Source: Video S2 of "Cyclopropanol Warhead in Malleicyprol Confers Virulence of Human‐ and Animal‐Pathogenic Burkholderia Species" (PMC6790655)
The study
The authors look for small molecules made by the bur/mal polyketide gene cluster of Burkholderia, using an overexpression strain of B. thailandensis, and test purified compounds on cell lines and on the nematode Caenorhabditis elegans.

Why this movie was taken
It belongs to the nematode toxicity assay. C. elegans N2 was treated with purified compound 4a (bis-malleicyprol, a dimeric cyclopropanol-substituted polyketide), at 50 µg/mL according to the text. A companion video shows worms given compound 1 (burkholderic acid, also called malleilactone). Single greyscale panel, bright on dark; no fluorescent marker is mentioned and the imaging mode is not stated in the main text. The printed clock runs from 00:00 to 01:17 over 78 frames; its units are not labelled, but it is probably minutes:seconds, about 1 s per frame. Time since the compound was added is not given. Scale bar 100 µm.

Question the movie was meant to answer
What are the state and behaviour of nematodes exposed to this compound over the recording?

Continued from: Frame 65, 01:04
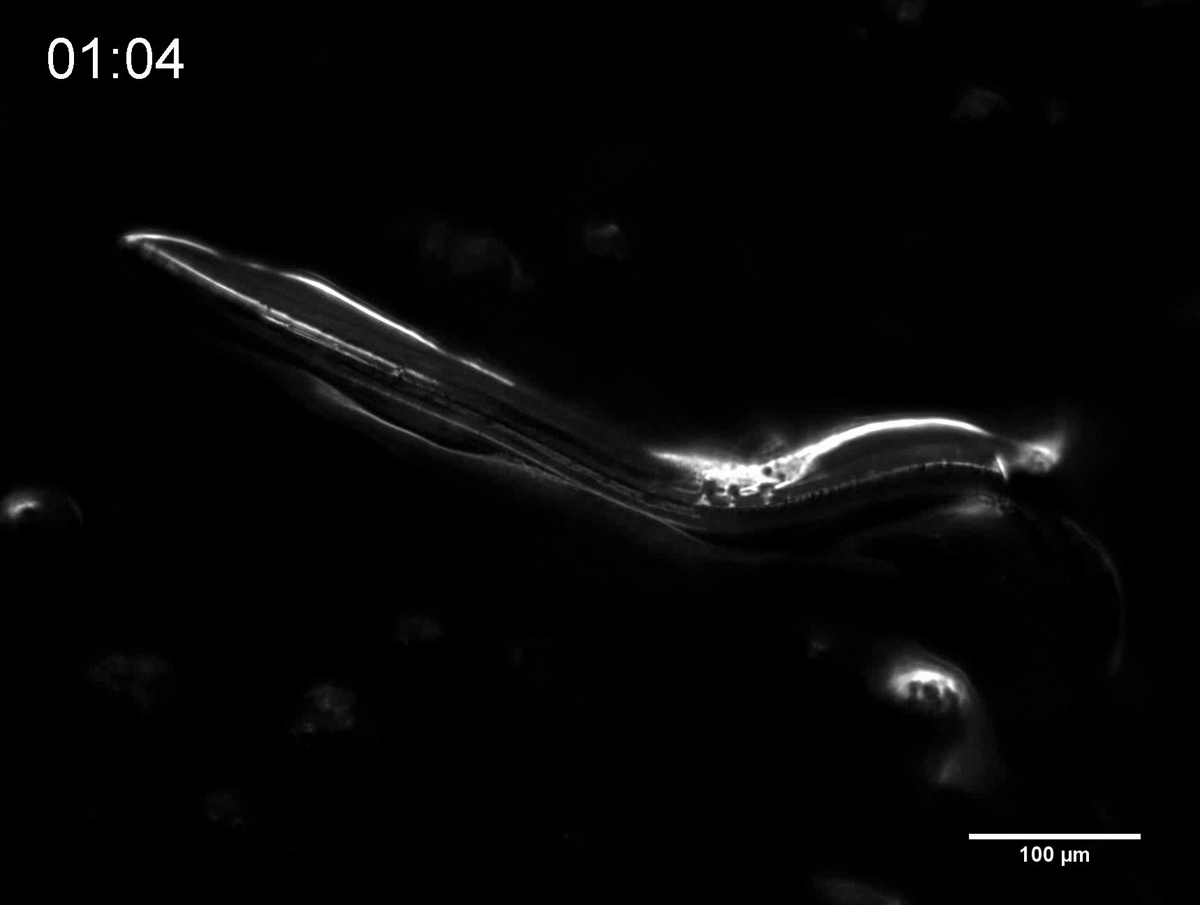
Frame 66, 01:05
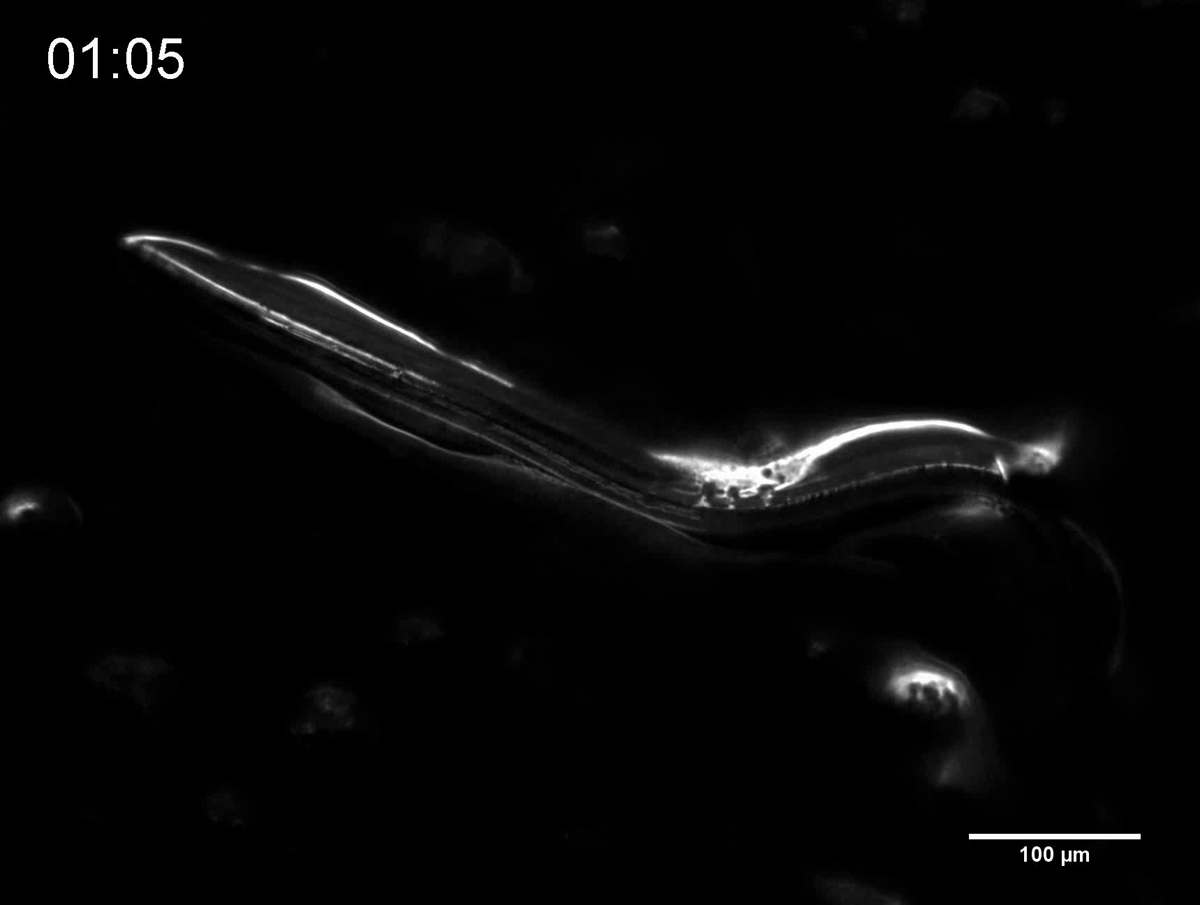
The worm makes no visible movement over this second, bringing the still period to about 65 seconds. The tapered end, the S-bend and the serrated line keep their shape, so sustained loss of motor output remains the likeliest reading.

The vesicle-like spaces, if they lie inside the body, say something about the tissue around them. They are about 6–9 µm across, and bodies of that size floating freely in watery fluid should wander by a few micrometres in a minute through Brownian motion alone. Instead the clearest ones have kept their separations to within a fraction of a micrometre, so they are probably held inside cells or in a stiff or crowded matrix. That argues against this region having already broken down into loose fluid, as can happen late after death, but it fits paralysis, recent death or deep quiescence equally well.

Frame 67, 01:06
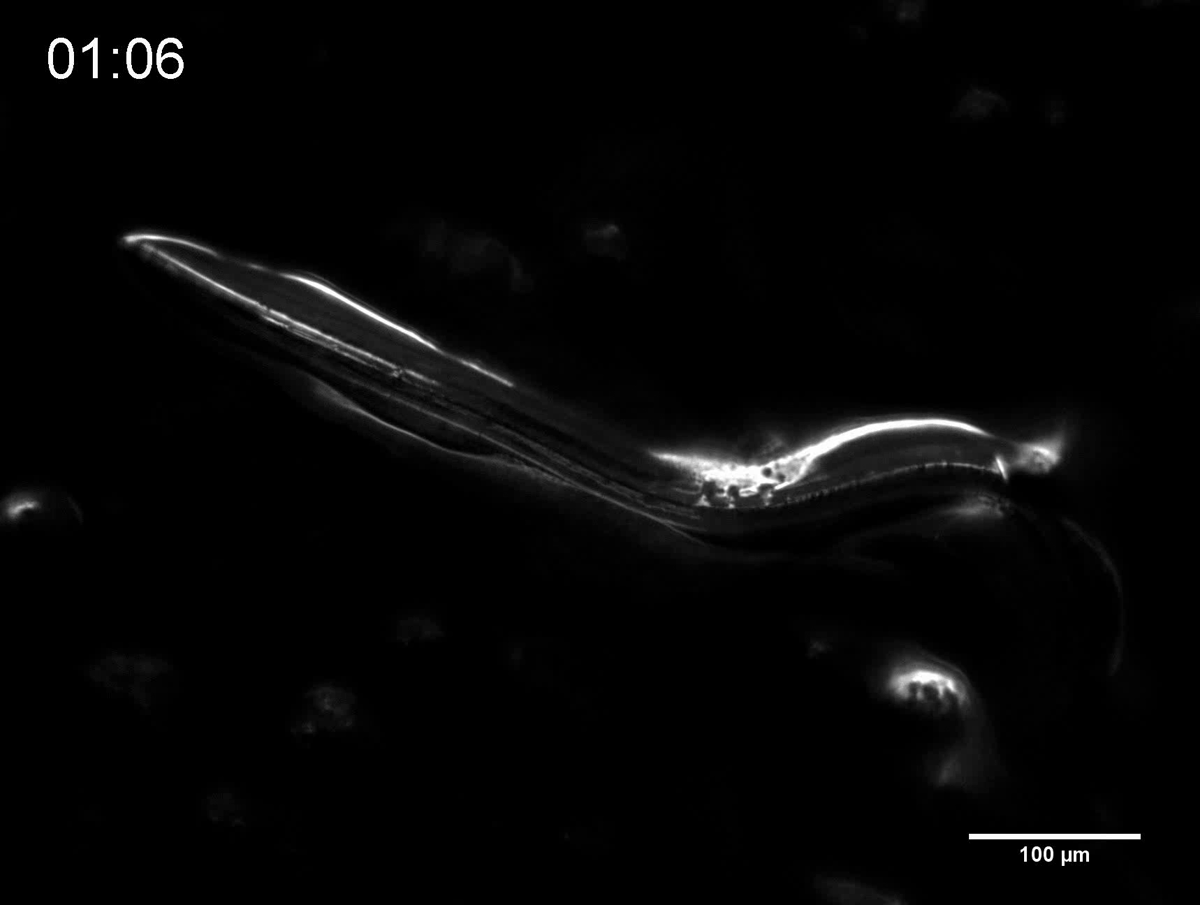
The worm makes no visible movement over this second, bringing the still period to about 66 seconds. The S-bend, serrated line and vesicle-like spaces all hold their places, so sustained loss of motor output remains the likeliest reading.

The steady brightness of the mid-body mass allows one limited further check. In other work, dying worms release blue-fluorescing anthranilate compounds from gut granules as a calcium-driven wave of cell death passes along the intestine, within minutes after a heat injury or over hours in slower deaths [PMC3720247]. No bright front spreads from the mass into neighbouring tissue here. That gives no sign of such a wave in progress, but the test is weak: the imaging mode is unknown, the gut is not clearly identified, the brightest part of the mass is saturated and so could hide a rise, and a slow wave would barely advance in a second. Paralysis, completed death and deep quiescence all remain possible.

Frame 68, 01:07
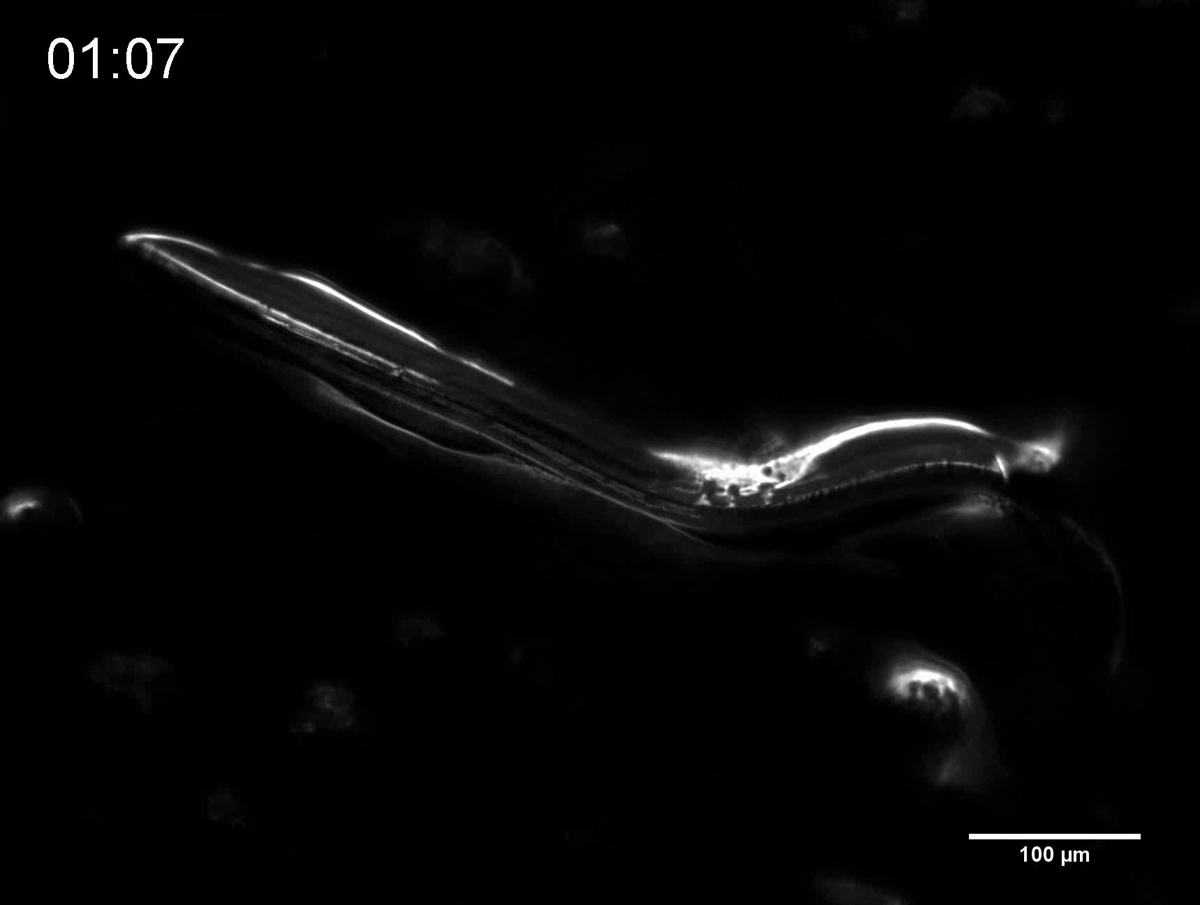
The worm makes no visible movement over this second, bringing the still period to about 67 seconds, so sustained loss of motor output remains the likeliest reading. The S-bend, the serrated line and the vesicle-like spaces hold their places, including those in the out-of-focus patch that may be a further stretch of body.

The stillness also seems to extend to depth. Body-wall muscle lies in four quadrants, so uneven contraction can roll the body or lift it out of plane as well as bend it. Either movement should blur or replace the fine longitudinal lines and the short oblique bar near the second bend, yet they stay equally sharp. A twitch directed toward or away from the viewer is therefore unlikely to have been missed in the focused region. Paralysis, death and deep quiescence remain unseparated.

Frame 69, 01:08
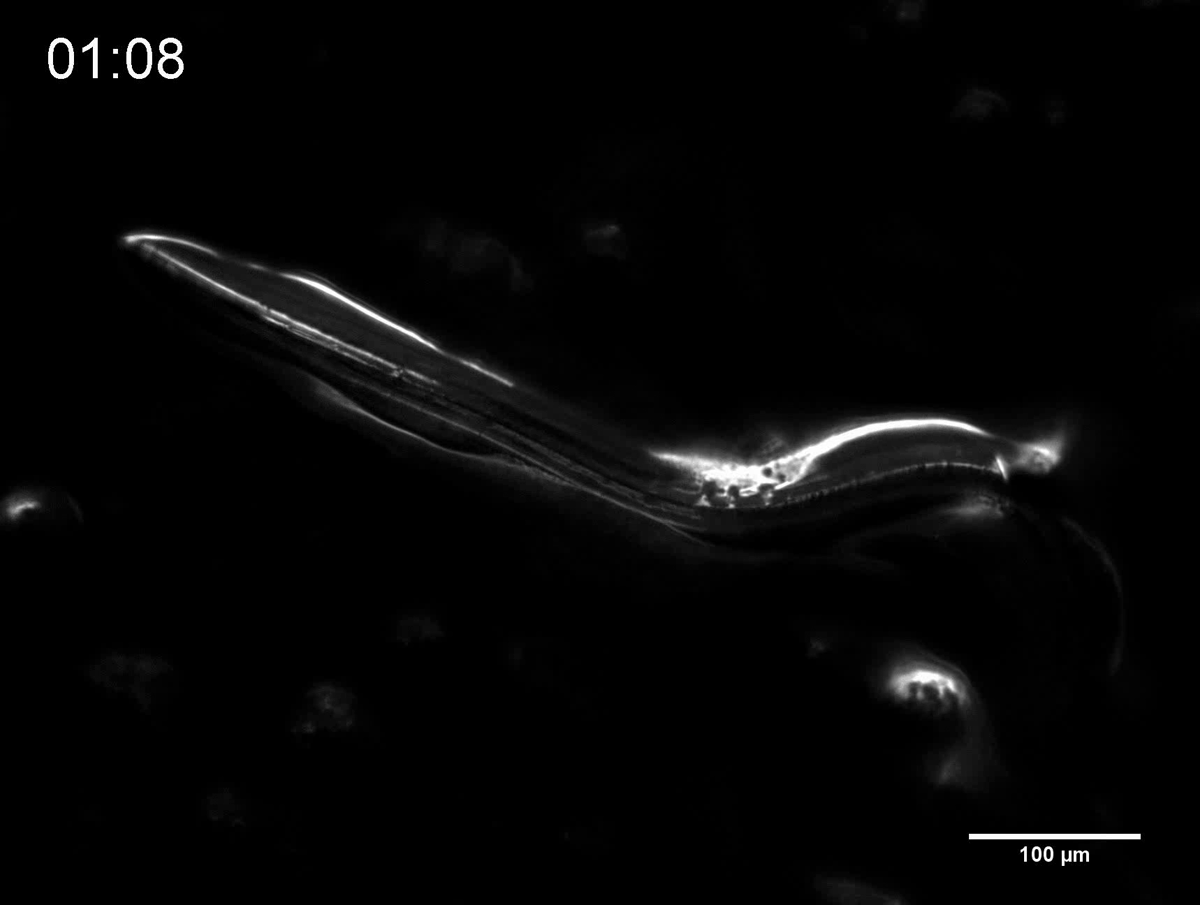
The worm makes no visible movement over this second, bringing the still period to about 68 seconds. The S-bend, the serrated line and the vesicle-like spaces keep their shape and spacing, so sustained loss of motor output remains the likeliest reading.

The quiescent alternative deserves a sharper form, because toxic stress can itself induce sleep. In other work, cell damage, including that caused by a pore-forming toxin, triggers EGF signalling to the ALA neuron, which releases neuropeptides that suppress locomotion, head movement, feeding and defecation together. The missing defecation contraction therefore points less strongly to failed gut or muscle, or to death, than earlier notes suggested, since a living, sleeping worm could also lack it. Sleeping worms usually relax toward a straighter posture, so the persistent bend fits this somewhat poorly, unless the mount holds it. Only arousal or later recovery, neither seen here, would separate this protective state from paralysis or death.

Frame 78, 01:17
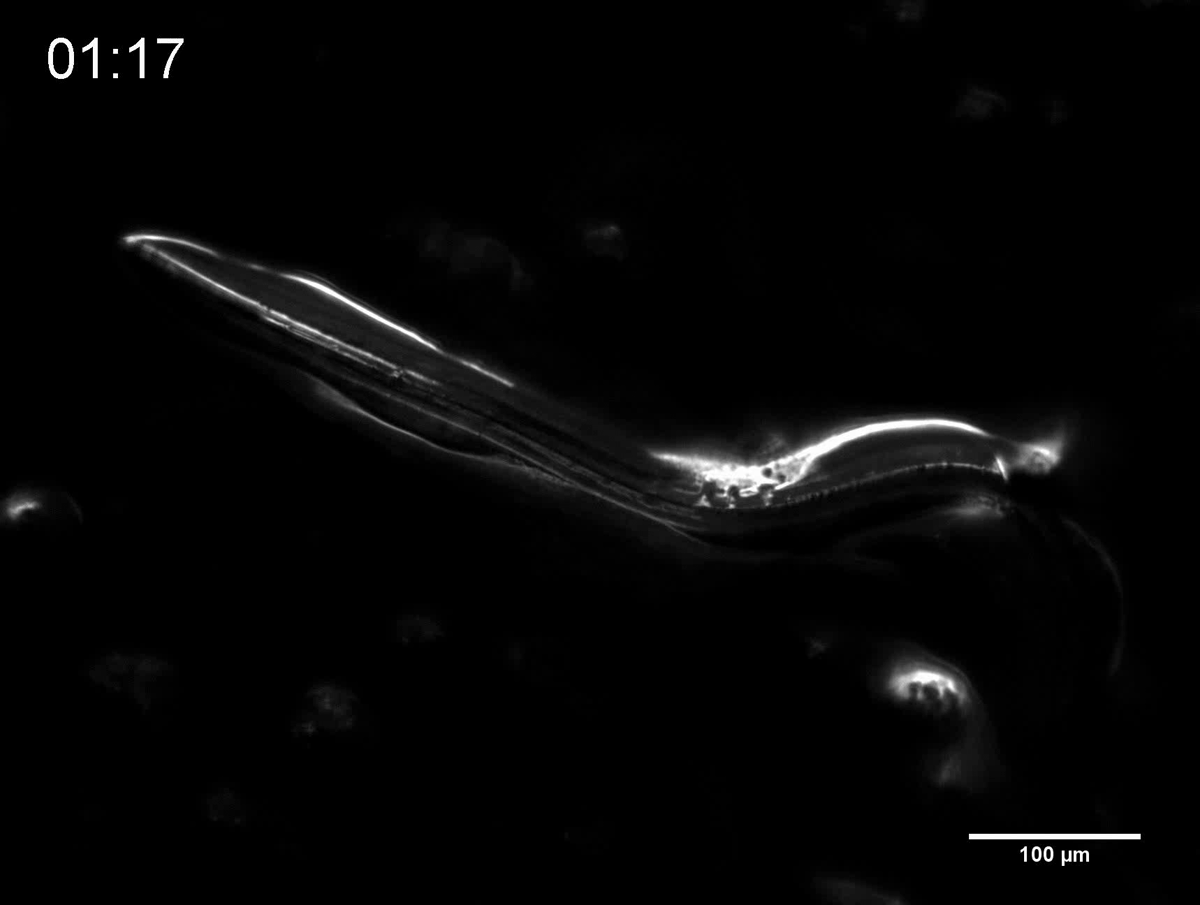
The worm ends the recording as it began, with no visible motor output. In the final nine seconds, the S-bend, tapered end and serrated line hold their places, and the vesicle-like spaces neither slide, merge nor enlarge. The clock very probably reads minutes and seconds, because worms in the companion recording, timed the same way, advance by only part of a body length per step. The stillness then lasts 77 seconds, more than one defecation cycle in a healthy, feeding animal and time for roughly 75 to 150 swimming bends, or fewer crawling waves.

The movie therefore shows sustained immobility without ongoing rupture, contracture or loosening of the internal contents. Whatever silenced the worm probably acted before the recording, with the motor system already at a stable endpoint. Toxic paralysis or death is the likeliest reading; in later work, 10 µg/mL of the malleicyprols killed nearly all worms [PMC12790350], below the dose here, which favours death. Stress-induced sleep remains possible without a touch test or recovery. Worms given burkholderic acid keep moving in the companion recording, which supports an effect of bis-malleicyprol, but untreated worms in the same mount would be needed to attribute the state firmly.

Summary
*C. elegans* moves when motor neurons excite body-wall muscle on one side and relax the other, bending a pressurised body enclosed by an elastic cuticle. In other work, healthy worms bend about once or twice per second in liquid and more slowly when crawling on a surface. This worm, exposed to bis-malleicyprol, showed no such output. From 00:00 to 01:17 it held one shallow S-bend. The tapered end did not swing, the body did not shorten, and the vesicle-like spaces at mid-body did not slide or deform. The worm shifted by less than a micrometre, together with the surrounding particles, so the shift was drift of the whole field. The clock very probably reads minutes and seconds, so the record also exceeds one usual defecation cycle of a feeding worm, about 50 seconds [PMC9374441], though worms off food or asleep can suppress that rhythm. The visible outline neither swelled nor leaked, and the round spaces did not grow or merge. The worm was therefore already in a stable, immobile state when recording began, and nothing visible shows how it got there. In the companion recording, sampled at the same rate, worms given burkholderic acid kept moving throughout.

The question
The movie answers this partly. Behaviour is clear: the worm makes no visible spontaneous movement, as 00:00, 00:27, 00:51, 01:04 and 01:17 show by their matching posture and internal landmarks. Physiological state is less clear. The visible body keeps its overall form without ongoing rupture, and toxic paralysis or death is the likeliest reading. Later work favours death at this dose, since 10 µg/mL of the malleicyprols killed nearly all worms [PMC12790350]. Stress-induced sleep or restraint by the mount remains possible, because no touch, recovery or identifiable pharyngeal pumping is seen. The companion worms support an effect of the compound, because burkholderic acid is the ring-opened isomer reported inactive on nematodes [PMC12790350]. Still, one worm, without a pre-exposure record or an untreated control in the same mount, cannot show that the compound caused the stillness, when it began or whether it is reversible.

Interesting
First, the S-bend persists although a relaxed, pressurised worm should tend to straighten. This could mean rigor, lost internal pressure or a mount that holds the shape. I am sure of the persistence, not the cause. Muscle calcium imaging, a cuticle puncture and dead or anaesthetised worms in the same mount would help separate these.

Second, dark round spaces about 6–9 µm across fill the mid-body mass, with similar ones in the out-of-focus patch. They could be toxic vacuoles, lipid droplets or normal gut or hypodermal vesicles. Confidence in toxicity is low. Time-lapse from compound addition, with lipid and lysosome markers and untreated controls, would test it.

Third, the serrations along the second bend are about 4–5 µm apart, wider than adult annuli, and one flank outline behind the tapered end bows up to about 16 µm from the neighbouring body line. Both could be cuticle that has folded or lifted after lost pressure, but the serrations may be internal and the outline may be a body edge out of focus. Confidence is good for the sizes, low for identity. A cuticle-collagen reporter combined with a muscle marker, imaged before and after exposure, could decide.

